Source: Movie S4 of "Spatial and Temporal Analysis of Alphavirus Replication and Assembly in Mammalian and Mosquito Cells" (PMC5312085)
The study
The authors use live imaging of fluorescently tagged Sindbis virus, together with electron microscopy, to compare viral replication and assembly in mammalian (BHK) and mosquito (C6/36) cells.

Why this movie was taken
It is a mutant control for the live imaging of dually labelled virus. BHK cells were transfected with viral RNA carrying the G91D mutation in the fusion loop of the E1 glycoprotein. Green is nsP3-eYFP, a viral replication protein; red is mCherry-E2, a viral envelope glycoprotein; yellow is where green and red overlap. Grey is the transmitted-light (differential interference contrast) image, which also shows cells without fluorescence. Single panel, live confocal imaging at 37°C. The printed clock runs from about 2 s to 4 min 10 s, about 2 s per frame; the time after transfection is not stated. Scale bar 10 µm. The magenta and cyan arrows were added by the authors to mark two kinds of site of interest.

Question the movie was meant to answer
With this E1 mutation, where do the red and green signals appear and move over time, in the fluorescent cells and in neighbouring cells?

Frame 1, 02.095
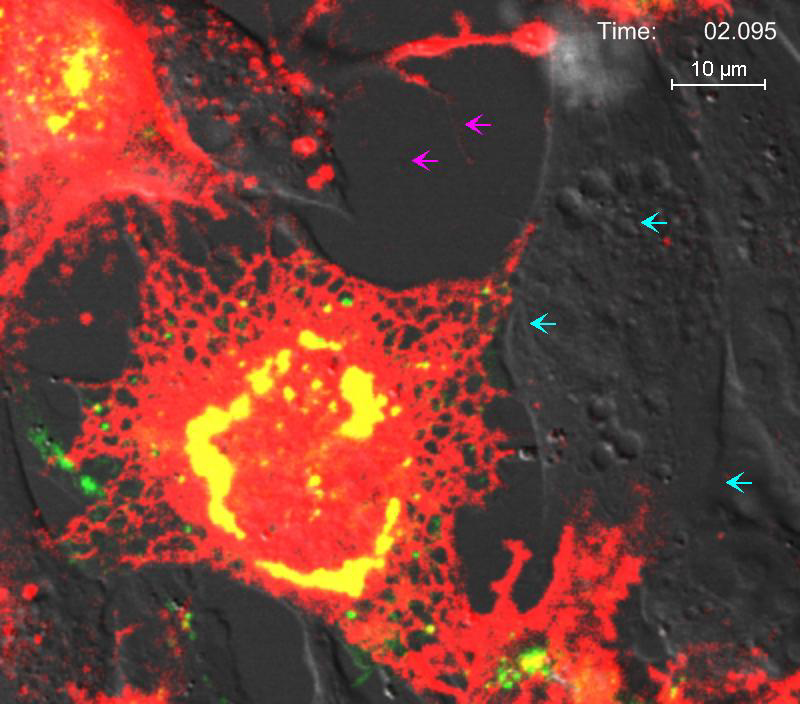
BHK cells here are making Sindbis virus from transfected RNA. nsP3, part of the replicase, marks replication sites and also gathers in cytoplasmic aggregates. E2 pairs with E1 in the ER and travels through the Golgi to the plasma membrane, where it meets nucleocapsids and virions bud. E1's fusion loop normally inserts into the endosomal membrane of the next cell. G91D puts a charge in that loop, and in related alphaviruses it blocks fusion. The movie therefore asks whether envelope protein still traffics and reaches neighbours when productive entry should fail.

Expression is already advanced. The central cell holds nsP3 in thick, broken arcs that probably surround the nucleus, with smaller puncta outside. Overlap with E2 in the arcs could mean shared vacuoles, but E2 is so bright that it alone proves no association; some peripheral nsP3 puncta lack E2. E2 fills the cell body and spreads into a polygonal mesh resembling peripheral ER, though surface membrane may contribute.

Expressing cells also carry E2 in branched processes, one a fine strand entering the cell-free gap at the magenta arrows. The neighbour beside the central cell has only sparse E2 specks and no obvious nsP3. Whether those specks are virions, membrane fragments or contacting processes cannot yet be told.

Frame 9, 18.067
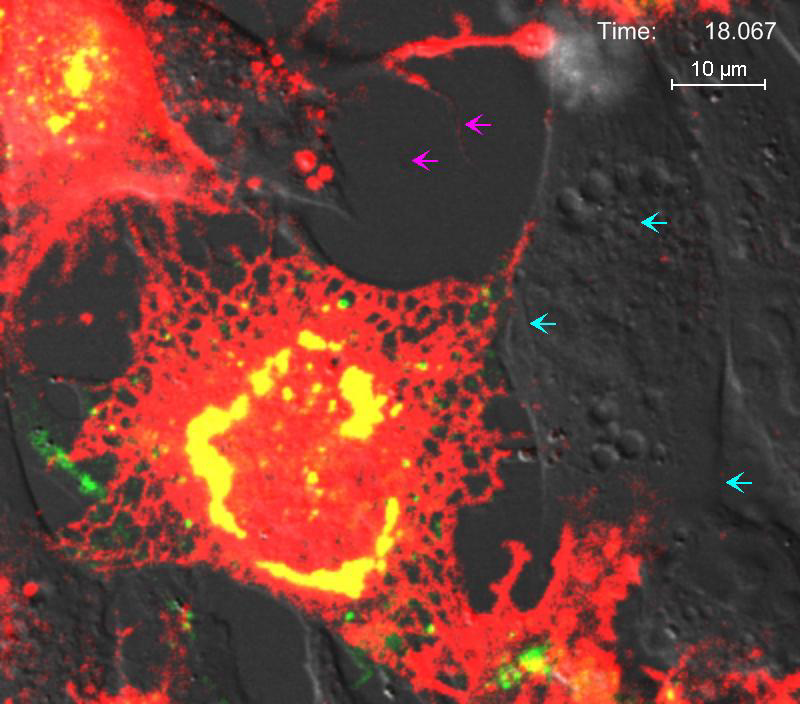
The central cell remodels its peripheral E2-bearing membrane within seconds, while its nsP3 assemblies stay in place. Across the 16 s, strands of the mesh shift and its polygonal gaps change outline, but the network as a whole persists. This favours the earlier ER reading: in other mammalian cells, motors slide ER tubules along microtubules and membrane fusion joins them into new junctions. Surface E2 may still be superimposed.

The thick perinuclear nsP3 arcs keep their form, and most smaller nsP3 puncta shift only slightly. The arcs are probably large, crowded or anchored assemblies, whereas the smaller structures sit in a moving cytoplasm, without clear long-range transport so far.

Beside the gap, the largest of several rounded E2 bodies moves about 1.5 µm toward two touching companions, as a vacuole or endosome carried through cytoplasm might. The fine E2 strand persists with small changes in shape, suggesting a flexible process still attached to its cell.

The neighbour carries one clearly brightest E2 speck, which moves about 1.8 µm away from the upper cyan arrow in small steps. That could be transport inside an endosome or movement on the cell surface. No nsP3 appears there, and 16 s is too short to expect new replication, so this does not yet test entry.

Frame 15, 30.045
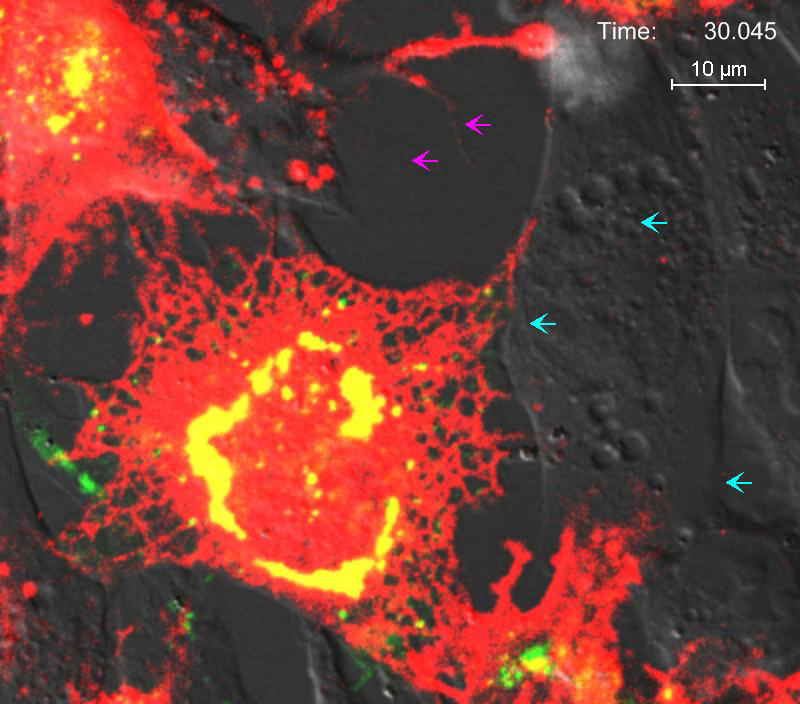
The central cell keeps its two viral protein pools on different timescales: E2-bearing membrane is rebuilt within seconds, while large nsP3 assemblies stay put. Mesh openings facing the gap merge, narrow and reshape, yet the perinuclear nsP3 arcs hold their outline over these 12 s. A compact nsP3 punctum near that edge also barely moves as the mesh around it changes, so it is probably held locally rather than carried by each shifting strand. This adds to the case for dynamic ER, and suggests nsP3 assemblies are not simply passengers on it.

Beside the gap, the largest rounded E2 body keeps approaching its companions, covering about another 1.4 µm. At roughly 1–2 µm across, these bodies are far too big to be single virions; vacuoles, endosomes or surface blebs are all possible.

The fine E2 strand persists. In the neighbour, the E2 speck that had just travelled now pauses, staying within about 0.3 µm. Movement followed by a pause suits an endosome that stops and starts, but also a surface particle that becomes tethered. No nsP3 is evident, so entry remains unresolved.

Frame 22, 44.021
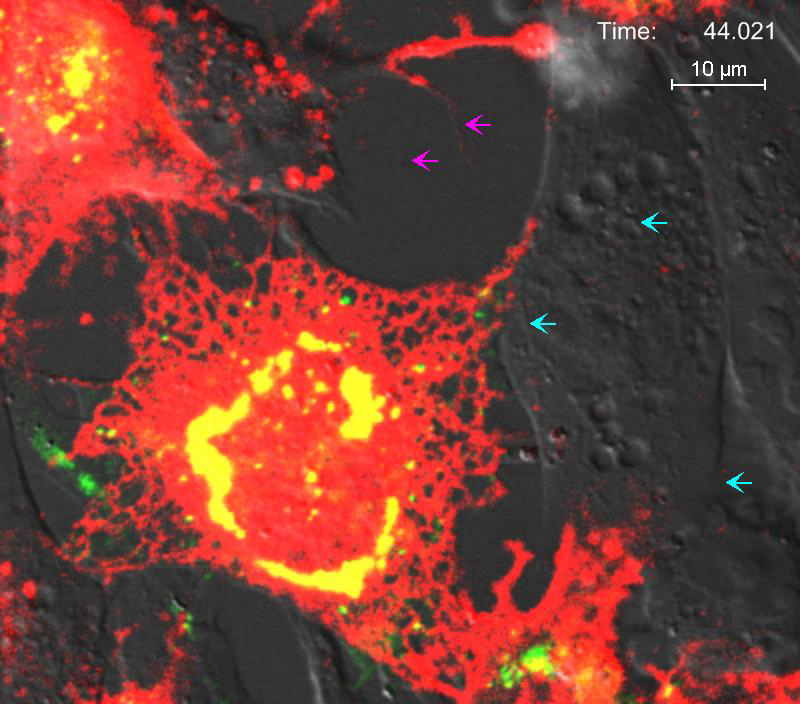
The central cell now moves one nsP3 punctum over a long distance while its neighbours stay local. Near the edge of the lobe facing away from the neighbour, a bright punctum leaves its site, passes beside another without merging, and covers about 2.8 µm toward the nucleus within 6–8 s, at up to about 0.7 µm/s. Such an inward burst fits motor transport along a microtubule; related chikungunya nsP3 granules also fall into static and motile classes [PMC6069192]. The perinuclear arcs again hold their shape.

Mesh openings along the gap-facing margin widen and reconnect over 14 s, yet the compact nsP3 punctum there moves only about half a micrometre and borders a clear opening. It probably sits in cytoplasm between ER tubules, so overlap where the mesh is denser may partly reflect crowding.

The E2-filled process along the gap's edge keeps its tip near the neighbour while its base bends toward the gap, as a flexible, anchored extension would. The largest rounded E2 body comes into line with its companions.

In the neighbour, the E2 speck moves on about 1 µm after its pause, still without evident nsP3. Stop-and-go movement is seen, but not where the particle sits.

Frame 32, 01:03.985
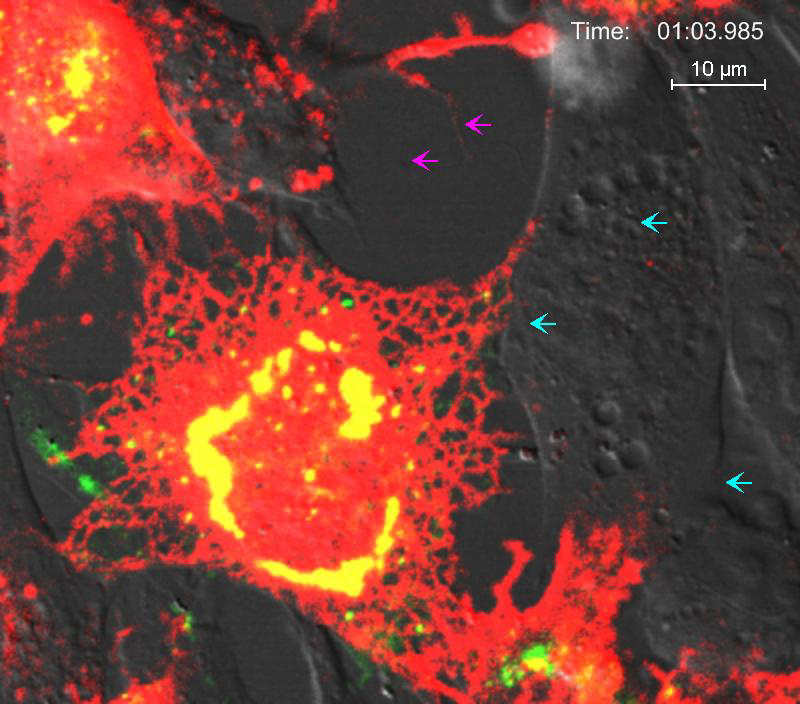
The central cell completes the inward delivery of its moving nsP3 punctum. It travels about another 2.4 µm toward the nucleus in roughly 10 s, then halts between the lobe and the arc and stays there. From start to halt it covers about 5 µm in 18 s, so some nsP3 assemblies are transported while the perinuclear arcs do not deform. The small puncta inside the arcs shift only slightly, and one beside the large mass fades from view. With E2 around them, these puncta suggest the section includes cytoplasm over or under the nucleus, since neither protein is expected inside it.

The E2-bearing network coarsens in places, with larger openings on the side facing the neighbour and at the opposite lower edge. In other cells, tubule sliding and ring closure do this, so the ER reading holds.

In the cell-free gap, a lone E2 speck appears beyond the fine strand for two frames, about 2.5 µm from its tip, then is gone. It is probably a particle drifting in the medium, such as a released virion, but its origin is unseen. The largest E2 body is now packed among its companions.

The neighbour's E2 speck turns sharply and moves about 1.7 µm on a new heading, without evident nsP3. A turn after a halt suits an endosome changing track.

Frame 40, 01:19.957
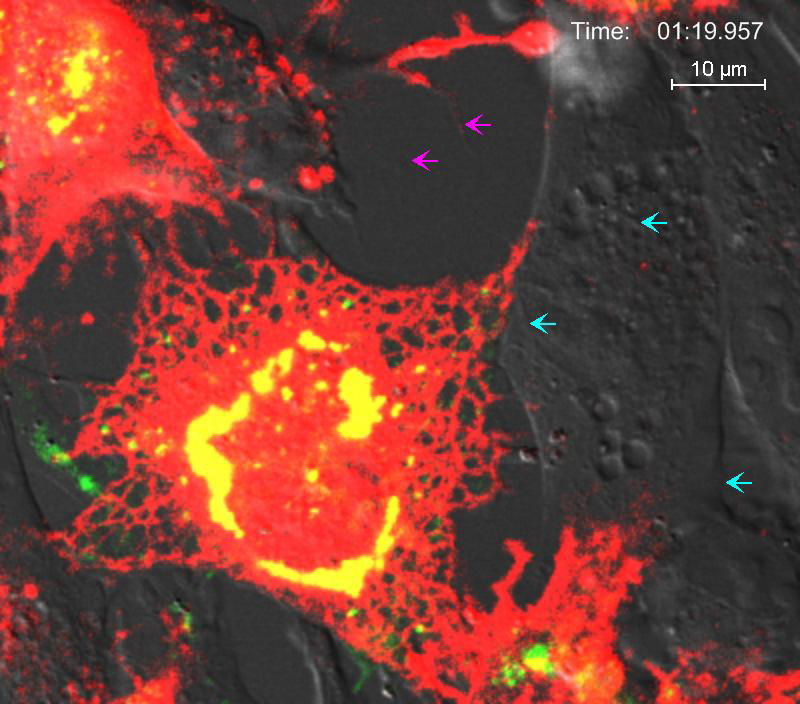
The central cell is now building membrane as well as opening it. In the lobe opposite the neighbour, fine E2-bearing strands subdivide clear areas, while openings on the side facing the gap enlarge. Near the process at the gap edge, a long straight strand forms for a few seconds and is then absorbed into the mesh. Extension and reconnection in both directions fit ER tubules drawn along microtubules, so the earlier coarsening was not a general collapse.

The perinuclear nsP3 arcs and the compact punctum near the gap hold position. The punctum that had been carried inward also stays where it stopped, so its transport was a single burst rather than a steady stream.

Beside the gap, the largest E2 body slides over its middle companion, so the row of three shortens to two touching lobes. They may be overlapping vacuoles or beginning to fuse. The fine strand loses E2 along the roughly 2 µm beyond the upper magenta arrow, by bending out of focus, retracting, or losing membrane at its tip.

In the neighbour, the E2 speck keeps its new heading, creeping about 0.9 µm over 16 s. It is slow but not stationary, so firm tethering is unlikely. Surface attachment and endosomal carriage remain indistinguishable, and no nsP3 appears.

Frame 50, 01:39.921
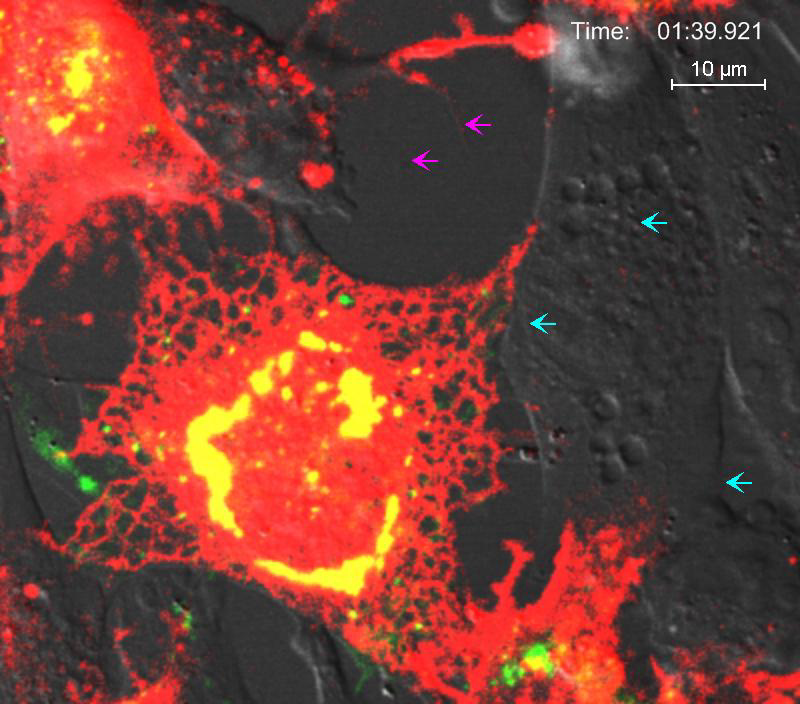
The neighbour's E2 speck makes its longest step so far, about 2.2 µm on the same heading, most of it in the first 12 s, and then stops. It dims but stays visible, so nothing suggests that it fused or broke up. A steady run followed by a halt suits an endosome moving along a microtubule, though a surface particle is not excluded. No nsP3 is seen there. Rounded vacuole-like bodies by the upper cyan arrow gain crisper outlines, having probably moved into the optical section.

A cell below the neighbour also carries E2: a brighter body in it runs about 4 µm in 20 s, around 0.2 µm/s. Directed movement of envelope-bearing compartments is thus not peculiar to one cell.

The central cell keeps rearranging its ER-like E2 mesh, region by region. In the lobe facing away from the neighbour, strands withdraw and leave a clear indentation, while on the opposite flank large openings become subdivided. The compact nsP3 punctum near the gap stays distinct from E2, and the perinuclear arcs hold, again pointing to separate mechanical control.

The E2 bodies beside the gap press into a still more compact mass with lobed edges, so contact and fusion both remain possible.

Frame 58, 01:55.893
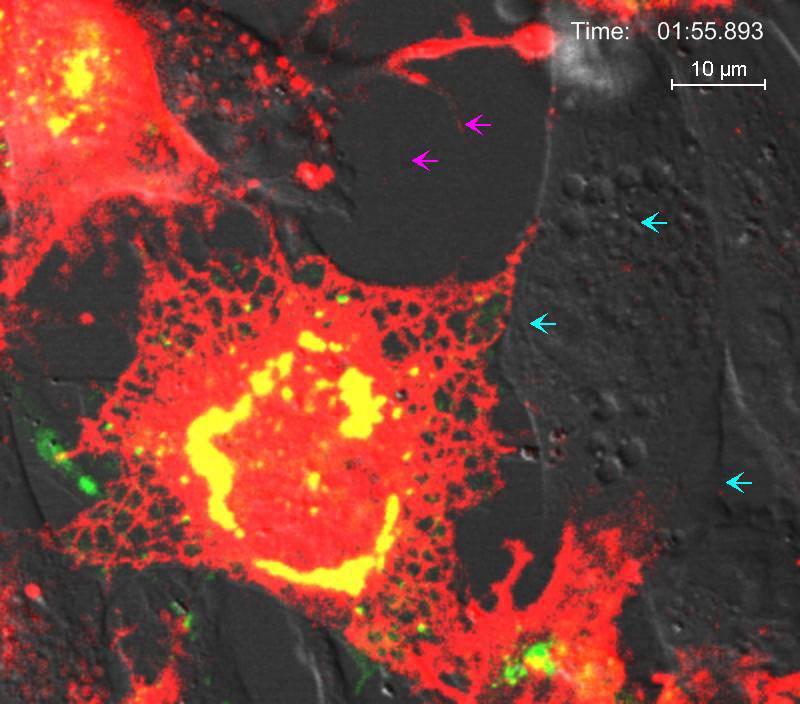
The expressing cell's fine E2 process stays attached but has not regained its full length. E2 brightens along the stretch up to the upper magenta arrow on its former curved course, while the last 2 µm or so beyond it remains without E2. Retraction or loss of membrane at the tip is therefore as likely as bending out of focus, and no particle is seen leaving it.

In the central cell, ER-like tubules part on the gap-facing side, widening several openings, while the lobe away from the neighbour refills with a finer mesh. A small refractile body that excludes E2, already faintly present beside the large nsP3 mass, becomes crisper. It is probably a vesicle or lipid droplet coming into focus. The mass does not deform around it, and the arcs hold.

Beside the gap, the E2 cluster shows distinct lobes again, evidence against full fusion. The neighbour's vacuole outlines soften, making focus a likelier cause than swelling of their earlier sharpening. Its E2 speck rests after its run, staying within about 0.6 µm. A resting endosome and a held surface particle look alike, and there is still no nsP3.

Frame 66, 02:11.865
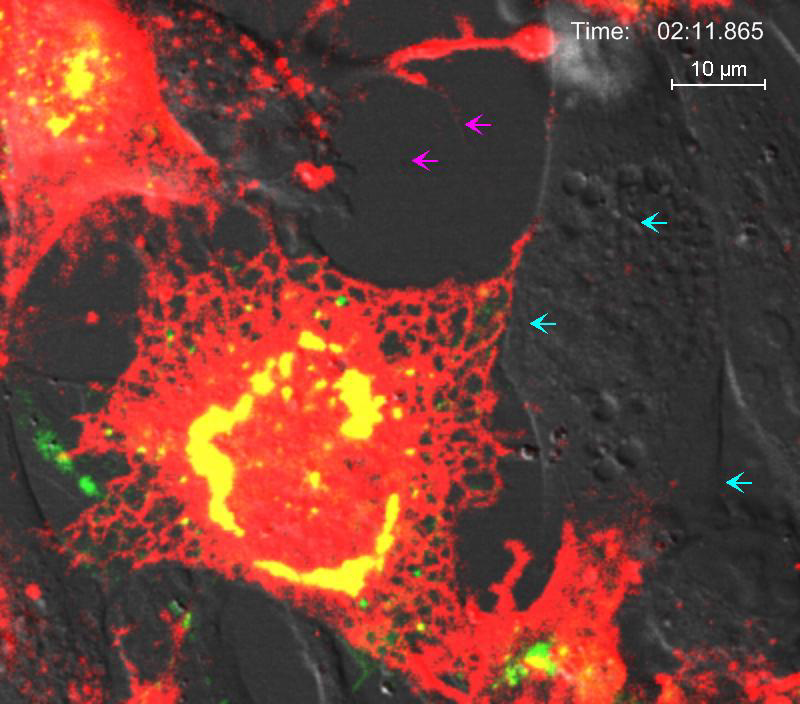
The central cell again keeps reshaping its E2-bearing, ER-like network without disturbing its nsP3 arcs. On the neighbour-facing margin, thin strands bow outward and join into loops a few micrometres across, as tubules do when they extend and connect. In the opposite lobe, the recently refilled mesh becomes more irregular and broken, so growth and loss are occurring in different regions of one cell.

Small nsP3 puncta stay close to where they were, but some lose their E2 overlap as the mesh shifts. The compact one near the gap and one in the lower lobe now look nearly E2-free. This strengthens the view that much of the peripheral overlap is chance crowding. The refractile body beside the large nsP3 mass fades, consistent with passage through the optical section.

The fine strand in the gap still carries E2 as far as the upper magenta arrow, on one course, as an attached process would. The neighbour's E2 speck stays paused, its net shift under a quarter of a micrometre over 16 s. Whatever moved it earlier has disengaged, or the particle is held. No nsP3 is evident there, so there is no sign of replication.

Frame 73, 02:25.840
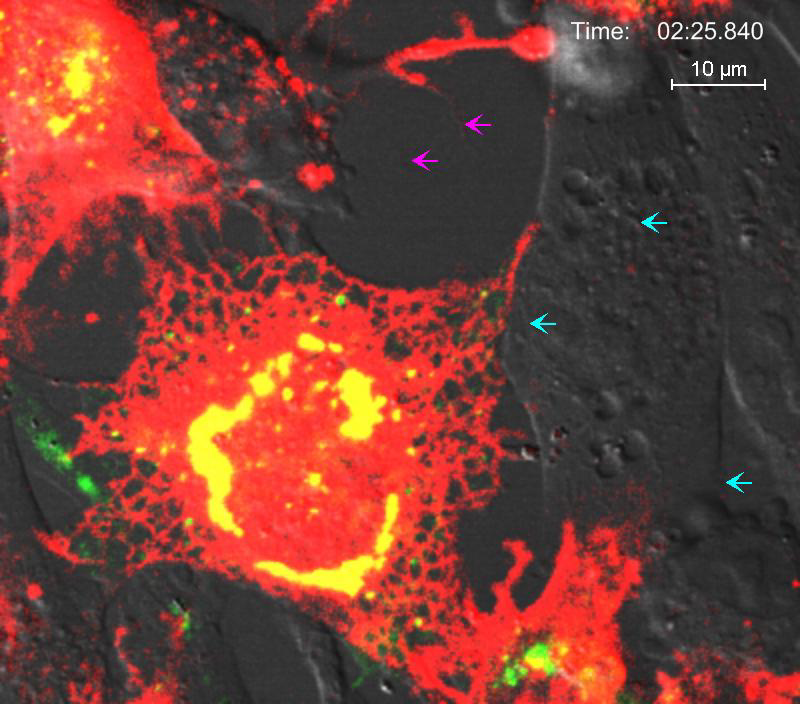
The central cell extends its E2-bearing membrane into the tip of the lobe facing away from the neighbour. Over about 14 s, a strand there lengthens by roughly 3 µm beyond the former mesh edge and thickens. Either ER tubules are being pulled into existing thin cytoplasm, or the cell edge is advancing with them; the first fits the preceding tubule dynamics better. On the neighbour-facing side, the large loops seen earlier give way to smaller, irregular openings, so those connections were short-lived.

The nsP3 arcs and the compact punctum near the gap again stay put. The gap-edge process straightens and fills more evenly with E2, its tip still against the neighbour.

The expressing cell below the neighbour keeps a diffuse E2 fringe beyond its dense edge, as it has from the start. It is probably a thin membrane sheet of that cell, since it adjoins the cell's edge, and should not be read as transferred virus. The neighbour's own E2 speck remains paused, within about 0.3 µm, without evident nsP3.

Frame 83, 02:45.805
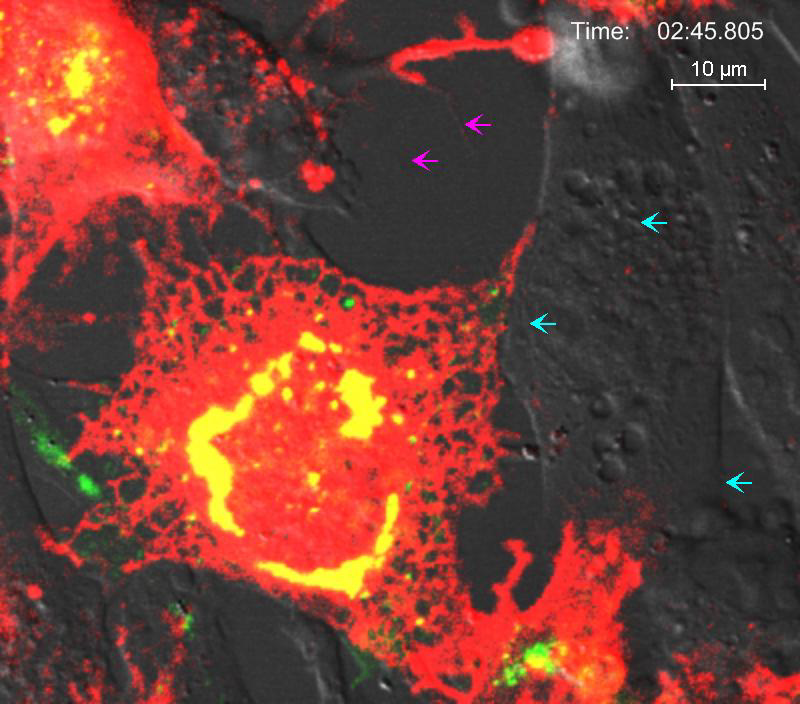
The central cell keeps redistributing its E2-bearing, ER-like membrane. In the lobe away from the neighbour, strands slim and openings widen around the newly extended tip, while the neighbour-facing flank rebuilds a finer mesh. The tip stays close to where it reached, so that extension has stalled rather than continued outward.

The compact nsP3 punctum near the gap drifts nearly 1 µm and remains distinct from E2, and another near the process base shifts similarly. Both are probably jostled by cytoplasm, while the perinuclear arcs remain fixed. The process itself becomes thinner and uneven with E2, so its fuller appearance was temporary; its tip keeps contact.

Beyond the neighbour's far edge, an E2 speck in the next cell runs about 3 µm in 6 s, at up to 0.8 µm/s, and then slows along the same line. A straight, fast run of this kind strongly suggests microtubule motors carrying a compartment inside that cell. It shows that E2-bearing material can be carried in cells that make no visible E2, but not that E1 fused.

The fine gap strand again reaches the upper magenta arrow. The neighbour's vacuoles sharpen once more, its E2 speck stays within about half a micrometre, and no nsP3 is evident.

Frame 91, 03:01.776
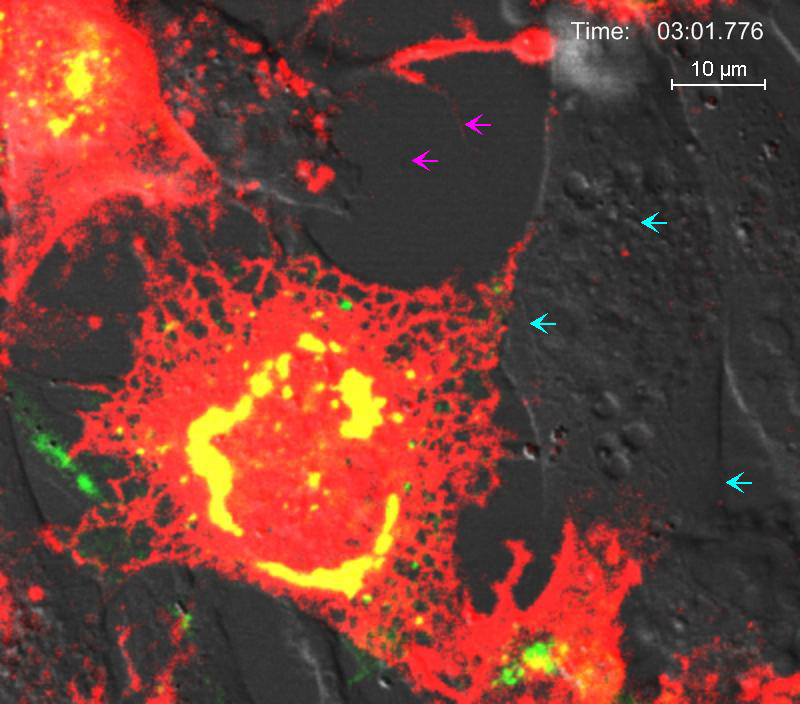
The neighbour's E2 speck sets off again after resting for more than a minute. It brightens and then moves about 1.8 µm toward the upper cyan arrow, most of it in the last 10 s, turning from the line of its previous run. Long rests, straight stretches and sharp turns fit an endosome switching between microtubules better than passive drift on the surface, though no marker shows an endosome here, and movement of either kind would not show that E1 fused. No nsP3 is evident in that cell.

The central cell opens its E2-bearing ER-like mesh along the upper margin, where strands now separate larger gaps and some end as short spikes, while the neighbour-facing flank breaks into finer openings. Just outside the lower arc, an nsP3 punctum becomes distinct from E2 within a few seconds and persists, having probably been uncovered by shifting membrane or brought into focus. The arcs do not move with this remodelling.

The gap-edge process turns patchy but keeps its contact.

